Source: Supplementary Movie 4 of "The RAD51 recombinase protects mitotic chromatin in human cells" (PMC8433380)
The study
The authors ask whether the recombinase RAD51 acts during mitosis in human cells whose DNA replication may be incomplete, and how replication stress and inhibitors added at mitosis bear on mitotic progression.

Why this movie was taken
It is the control in a set of live confocal movies of U2OS cells. Cells were synchronised by double thymidine block, released into S phase without aphidicolin (a DNA polymerase inhibitor used in other movies to cause mild replication stress), held at the G2/M boundary for 12 h with the CDK1 inhibitor RO3306, then released into mitosis with only DMSO vehicle. The cells stably express mCherry-tagged histone H2B (chromatin, red) and GFP-tagged lamin B1 (nuclear envelope, green). Single panel; images 5 min apart; the printed clock runs from 5 to 60 min, and what its zero marks is not stated. Scale bar 5 µm.

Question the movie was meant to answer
How do the chromatin and nuclear envelope of a cell without added replication stress or mitotic inhibitor change over time after release, and how long does its mitosis take?

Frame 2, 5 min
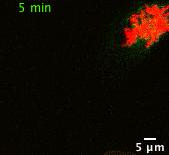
This U2OS cell has just broken down its nuclear envelope and entered prometaphase. At the printed 0 min a lamin B1 rim still enclosed its nucleus, and the H2B-marked chromatin was granular, perhaps in early prophase. Five minutes later the rim is gone and the chromatin is a ragged, condensed mass with arms projecting from its edge. Breakdown therefore fell between 0 and 5 min. It was recent: lamin B1 is still about three times stronger among the chromosomes than in the nearby cytoplasm, where only a weak haze has spread. One cluster of chromosomes already reaches beyond this lamin-rich zone. The cell is cut off by the field edge, so I cannot see the whole set.

In interphase, lamin B1 polymers line the inner nuclear membrane. RO3306 holds cells at G2/M by blocking CDK1. From other work, washing it out lets CDK1–cyclin B phosphorylate lamins and activate condensins, so the lamina depolymerises as chromosomes compact. Spindle microtubules then capture kinetochores, and the spindle checkpoint delays anaphase until all are attached.

This control, given neither aphidicolin nor a mitotic inhibitor, shows unperturbed pace in one cell, and breakdown gives a starting point good to 5 min. How long after washout the clock's zero falls is not stated.

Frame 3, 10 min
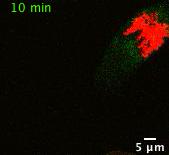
The cell is still in prometaphase, and its spindle is probably gathering the chromosomes toward a plate. The H2B-marked mass has been reshaped within 5 min into a denser body with fewer gaps at its core. It is not yet aligned: one long projection and several shorter arms still reach out around a notch. Such uneven repositioning fits microtubules pulling and pushing on chromosomes at different stages of attachment, although the spindle is unlabelled and rotation of the mass could contribute.

Lamin B1 remains disassembled, with no rim around the chromatin. Its haze is now clearer in the cytoplasm on the notched side and also appears on the opposite side, while the lamin signal overlapping the chromatin has weakened. Lamin may be clearing from among the chromosomes as they pack together, but a change in focal plane or cell shape could also brighten the haze. Without separated chromatids, there is no sign of anaphase.

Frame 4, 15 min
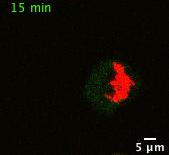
The cell is rounding up while its chromosomes congress into a plate, placing it in late prometaphase. The broad H2B mass has narrowed within 5 min into a curved band about 17 µm long, as expected if most kinetochores are gaining attachments to both spindle poles and being drawn to the equator. Alignment is incomplete: arms or chromosomes protrude on both faces, and one end hooks into the cytoplasm. Such stragglers would probably keep the spindle checkpoint active, although turning of the mass could account for part of the narrowing.

Lamin B1 is still dispersed with no rim, consistent with high CDK1 activity. Its haze now outlines a roundish body about 25 by 21 µm, where 5 min ago it marked an elongated one at least 42 µm long. The cell and chromatin have also moved by more than 20 µm, toward and past the former cytoplasmic tail. A neighbour at the field edge stays put, so the stage did not shift; the cell itself moved, probably as mitotic rounding loosened its adhesions and drew the body in toward its remaining attachment. The plate is off-centre, at least in this plane, with more cytoplasm on its concave side. Sister chromatids have not separated.

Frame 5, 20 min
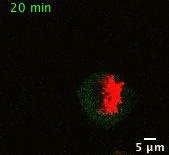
The chromosomes are still being aligned, and the cell is nearing metaphase without having reached a tight plate. The curved H2B band has straightened, and the hook at one end is no longer distinct, as expected if lagging chromosomes are being drawn toward the equator; some turning of the plate could add to this. The band remains about 16 µm long and is no thinner. Arms still stick out from both faces, with fainter chromatin trailing at both ends on the side with more cytoplasm. Some kinetochores may therefore still lack proper bipolar attachment, which would keep the checkpoint on, though long arms can also protrude from aligned chromosomes.

A small gap inside the mass does not run along the plate, so it is not evidence of sister separation. Lamin B1 stays dispersed on both sides with no rim, consistent with CDK1 activity still being high. The plate sits somewhat nearer the cell's middle, perhaps because the spindle is centring, and the whole cell has drifted only about 6 µm.

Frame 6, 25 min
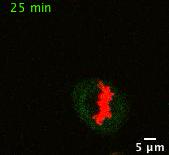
The cell has now reached metaphase or is very close to it, with most chromosomes held at the spindle equator. The H2B band has narrowed from roughly 8–9 µm to about 5–6 µm across while staying about 18 µm long, and the internal gap has closed. This fits balanced pulling on bioriented kinetochores, though a turn toward an edge-on view could exaggerate the thinning. A thin, fainter chromatin strand still angles off one end and the other end is forked; these may be long arms or late-aligning chromosomes, so checkpoint status is uncertain.

The plate now lies near the cell's middle, supporting the earlier idea that the spindle is centring. Lamin B1 still forms no rim, but its haze leaves darker zones beside the plate, clearest on one face. These are probably where the unlabelled spindle excludes membranes, since B-type lamins stay farnesylated and can remain membrane-bound in mitosis. Sister chromatids have not separated.

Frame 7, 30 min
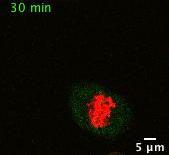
The cell is most likely in very early anaphase, with sister chromatids starting to part but their two sets still overlapping. The H2B mass has shortened from about 18 to 14–15 µm and broadened to about 8–10 µm. Within it two roughly parallel, denser bands now run along the plate some 3 µm apart, with a shallow, mottled dip between them that was absent at 25 min. Other cells filmed in this study likewise have sets shortened from about 18–20 to 13–14 µm in their first anaphase frames, probably as the chromosomes are drawn toward focused poles. If so, the checkpoint has been satisfied and cohesin is being cut.

A tilted spindle remains possible, because a plate seen partly face-on would also look broader and mottled, and spindles in other cultured cells do rock during metaphase. However, simply tipping a disc need not shorten its long dimension. The dip is shallow enough that one plane cannot settle the matter, and some chromosomes may still trail. The small gap near one corner only sets off a projecting arm.

Lamin B1 remains dispersed with no rim, and the lamin-poor zones beside the plate are less distinct. Nuclear reassembly has not visibly begun.

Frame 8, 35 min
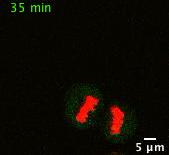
The cell is now well through anaphase, with its sister chromatids in two sets whose centres lie about 13 µm apart. Each H2B set is a compact bar roughly 12 µm long. From other work, once the checkpoint is satisfied, APC/C triggers separase to cut cohesin; kinetochore fibres then shorten and the spindle elongates. If the bands seen 3 µm apart at 30 min were the parting sisters, they separated at about 2 µm/min and anaphase began between 25 and 30 min. If that view was a tilted plate, onset came just afterwards. The cell body has lengthened from about 29 to 36 µm, as expected when the anaphase spindle and cortex elongate together.

No H2B bridge or lagging chromosome spans the gap in this plane, though ultrafine DNA bridges lack histones and would be missed. Lamin B1 haze now forms two lobes with a dark zone between them, probably a furrow starting to ingress and membranes excluded by the central spindle. Neither set has a clear lamin rim, so lamina reassembly is not yet evident although CDK1 activity is presumably falling.

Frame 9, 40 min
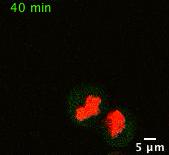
The cell has moved from anaphase into early telophase, with poleward separation essentially over and nuclear reassembly beginning. The two H2B sets remain about 13 µm apart, after gaining about 10 µm in the previous interval, so nearly all measurable separation took place before 35 min. Each bar has instead changed shape: one is bent and lobed, the other has thickened from about 5–6 to 8 µm. Both now cover roughly 30% more area. Early decompaction or relaxation of trailing arms could do this, and growth in both sets makes simple turning of a disc toward face-on view less likely as the only cause.

Lamin B1 signal over the chromatin has risen to about 1.5–2 times that of the cytoplasm, where before the two were nearly equal, while the haze is no stronger. This fits lamin B1 gathering on the chromosomes as falling CDK1 activity and phosphatases reverse lamin phosphorylation, although no distinct rim is resolved. The lamin lobes stay separated by a dark cleft, consistent with continuing cytokinesis, and no H2B bridge is evident.

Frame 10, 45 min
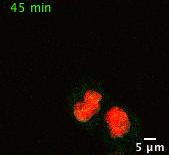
The daughter cells are now rebuilding their nuclei, placing the cell in telophase. Lamin B1 lines parts of the chromatin edge as a thin, incomplete rim, clearest on the outer face of one set and around the rounded lobe of the other. Lamin B1 over the chromatin is now about three times the cytoplasmic level, and the haze has faded, so it is probably moving from the dispersed pool onto the re-forming envelope. That puts the first resolved rim 10 min after the sisters were clearly apart, and probably 15–20 min after anaphase onset.

The chromatin has also lost its angular outline. One set has grown from about 8 by 12 to 10 by 13 µm into a smooth oval, and both look less uniformly dense in H2B. Decompaction, perhaps helped by resumed nuclear import, would explain this, though flattening or turning could contribute. The other set stays lobed, with a notch facing away from its sister, possibly where the spindle pole sat. The sets are only about 1 µm further apart, and no H2B bridge or separate fragment is visible.

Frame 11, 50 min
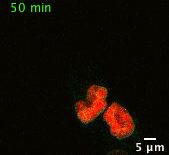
The two daughter nuclei are becoming enclosed and are expanding, so the cell is in late telophase. The lamin B1 rim now follows most of both chromatin masses, including the faces turned toward each other, and the cytoplasmic haze is weaker still. This supports continued transfer of dispersed lamin B1 onto the re-forming envelope, although the rim remains faint and patchy, and a sealed envelope cannot be judged at this resolution.

H2B signal is dimmer and more textured, while both nuclei have grown by about 30% in area; the oval one has lengthened from about 13 to 15 µm and the lobed one from about 15 to 17–18 µm. Growth in both makes decompaction with nuclear import more likely than turning alone. The lobed nucleus's notch has deepened, and its sister now has an H2B-poor centre bordered on one side by a lamin B1 line. Both fit chromatin that wrapped around the former spindle pole, with envelope lining the gap; re-forming nucleoli could also empty the sister's centre of H2B but would not by themselves explain a lamin line.

The nuclei nearly touch, with centres about 1 µm closer, probably through swelling and relaxation of the elongated spindle. No clear H2B bridge joins them; abscission is not visible.

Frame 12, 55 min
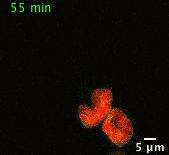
The daughter nuclei are still maturing in late telophase, with their lamina persisting around both while their chromatin loosens unevenly. The lamin B1 rim can be followed around most of each nucleus, and the cytoplasmic haze remains faint, as expected if most of the dispersed pool has joined the envelope. H2B has dimmed most in the lobe beside the notch and across much of the oval nucleus, but stays dense along the sister-facing sides. Decompaction may lag there, although thicker chromatin in this plane would look the same.

Growth has slowed: each nucleus gains only about 5% in area, against some 30% in the previous interval. Lamin B1 streaks persist inside the oval nucleus and show as short lines in the lobed one, probably envelope folds. One still borders the oval nucleus's H2B-poor hole, which is now sharper, again favouring an envelope-lined gap over a nucleolus.

The nuclei now appear to touch, with centres about 1 µm closer. Separate rims remain largely traceable, so contact does not imply a chromatin bridge or fusion, and abscission remains unseen.

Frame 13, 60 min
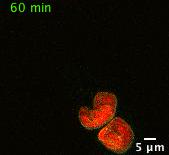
The daughter nuclei are now entering early G1-like organisation, and each appears to be enclosed by its own lamina. The lamin B1 rim is more even around both, and two rims with a thin dark gap between them line the facing sides. This strengthens the case against fusion, and no H2B bridge crosses the gap, though abscission remains unseen.

Both nuclei are still expanding, by about 10% in area and now mainly in width: the oval one broadens from about 12 to 13–14 µm, while their centres stay about 12 µm apart. Import-driven swelling and cell flattening could both contribute. H2B has dimmed further in the lobe beside the notch but remains dense next to it, so decompaction is uneven. The oval nucleus's hole has largely filled while lamin B1 streaks persist there, which suggests a closing envelope-lined gap, although a focus shift could do the same.

In this control, envelope breakdown fell between 0 and 5 min, anaphase probably began between 25 and 30 min, and the sisters were clearly apart by 35 min. Breakdown to anaphase therefore took about 20–30 min, and largely continuous rims appeared 20–30 min after that onset. Completion of cytokinesis cannot be timed here.

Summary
A dividing cell dismantles its lamina, aligns its chromosomes on a spindle, separates the sister chromatids and builds a nucleus around each set. From other work, high CDK1 activity keeps lamins disassembled, and its fall after the checkpoint is satisfied permits reassembly. At the printed 0 min this U2OS cell still had a lamin B1 rim around its chromatin. By 5 min the rim was gone and it was in prometaphase, with ragged H2B chromatin and much lamin B1 still among the chromosomes; by 10 min that lamin had dispersed. Between 10 and 15 min the cell rounded up and moved more than 20 µm. The chromosomes congressed at 15–20 min and formed a near-metaphase plate by 25 min. The 30 min frame most likely shows very early anaphase, with a tilted plate the main alternative. By 35 min the sisters were two compact sets about 13 µm apart, and they separated little afterwards. Lamin B1 gathered on chromatin from 40 min, formed a partial rim at 45 min and was largely continuous by 50–60 min, while its cytoplasmic haze faded. The chromatin meanwhile swelled and thinned unevenly; its mean H2B signal fell but its summed signal did not, so bleaching alone is a poor explanation. Two separate nuclei resulted, with no visible H2B bridge.

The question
The movie answers this for one cell, to within its 5 min sampling. The order is intact lamina (0 min), envelope breakdown (0–5 min), unaligned then congressing chromosomes (5–20 min), plate (25 min), probable anaphase onset (25–30 min, at the latest just before 35), separated sisters (35 min), partial rims (45 min) and enclosed, decondensing nuclei (50–60 min). Breakdown to anaphase onset thus took about 20–30 min, and no more than 35. For scale, RPE-1 cells whose chromosomes all aligned after washout of a CENP-E inhibitor took a median of 27 min (PMC9066052). Breakdown to partial rims took 40–45 min and to largely continuous ones about 45–60 min. How long after RO3306 washout the clock's zero falls is not stated: other movies of the set start at different distances before breakdown, so zero is not a common mitotic landmark. Abscission was not seen. One cell in one plane cannot give a typical control duration or exclude ultrafine bridges.

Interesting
1. One daughter nucleus kept a deep notch facing away from its sister from 45 to 60 min, while the other became a rounded oval with a transient central hole. The spindle pole may have shaped both, seen at different angles. In HeLa cells with Aurora A inhibited, segregated chromosomes bend around NuMA-rich poles (PMC12669695), but no such defect is shown here. Lobed daughter nuclei also occur in the aphidicolin-treated and B02-treated cells of this study, so the notch marks neither treatment. I am moderately confident. Labelling centrosomes and NuMA in 3D stacks would test this, and following G1 would show whether the notch resolves.

2. A lamin B1 line bordered the oval nucleus's hole by 50 min, and streaks lay inside both nuclei through 60 min as the hole filled. They could be envelope folds trapped as chromatin closed over a gap. Confidence is low to moderate, since oblique surfaces could look similar. A membrane marker, a nucleolar marker and correlative electron microscopy would distinguish these.

3. H2B stayed dense on the sister-facing sides as other regions dimmed at 55–60 min. Decompaction may begin unevenly, perhaps following local envelope assembly or import. Confidence is low, because thicker chromatin would look the same. Volumetric imaging with a compaction sensor and an import reporter would test it.

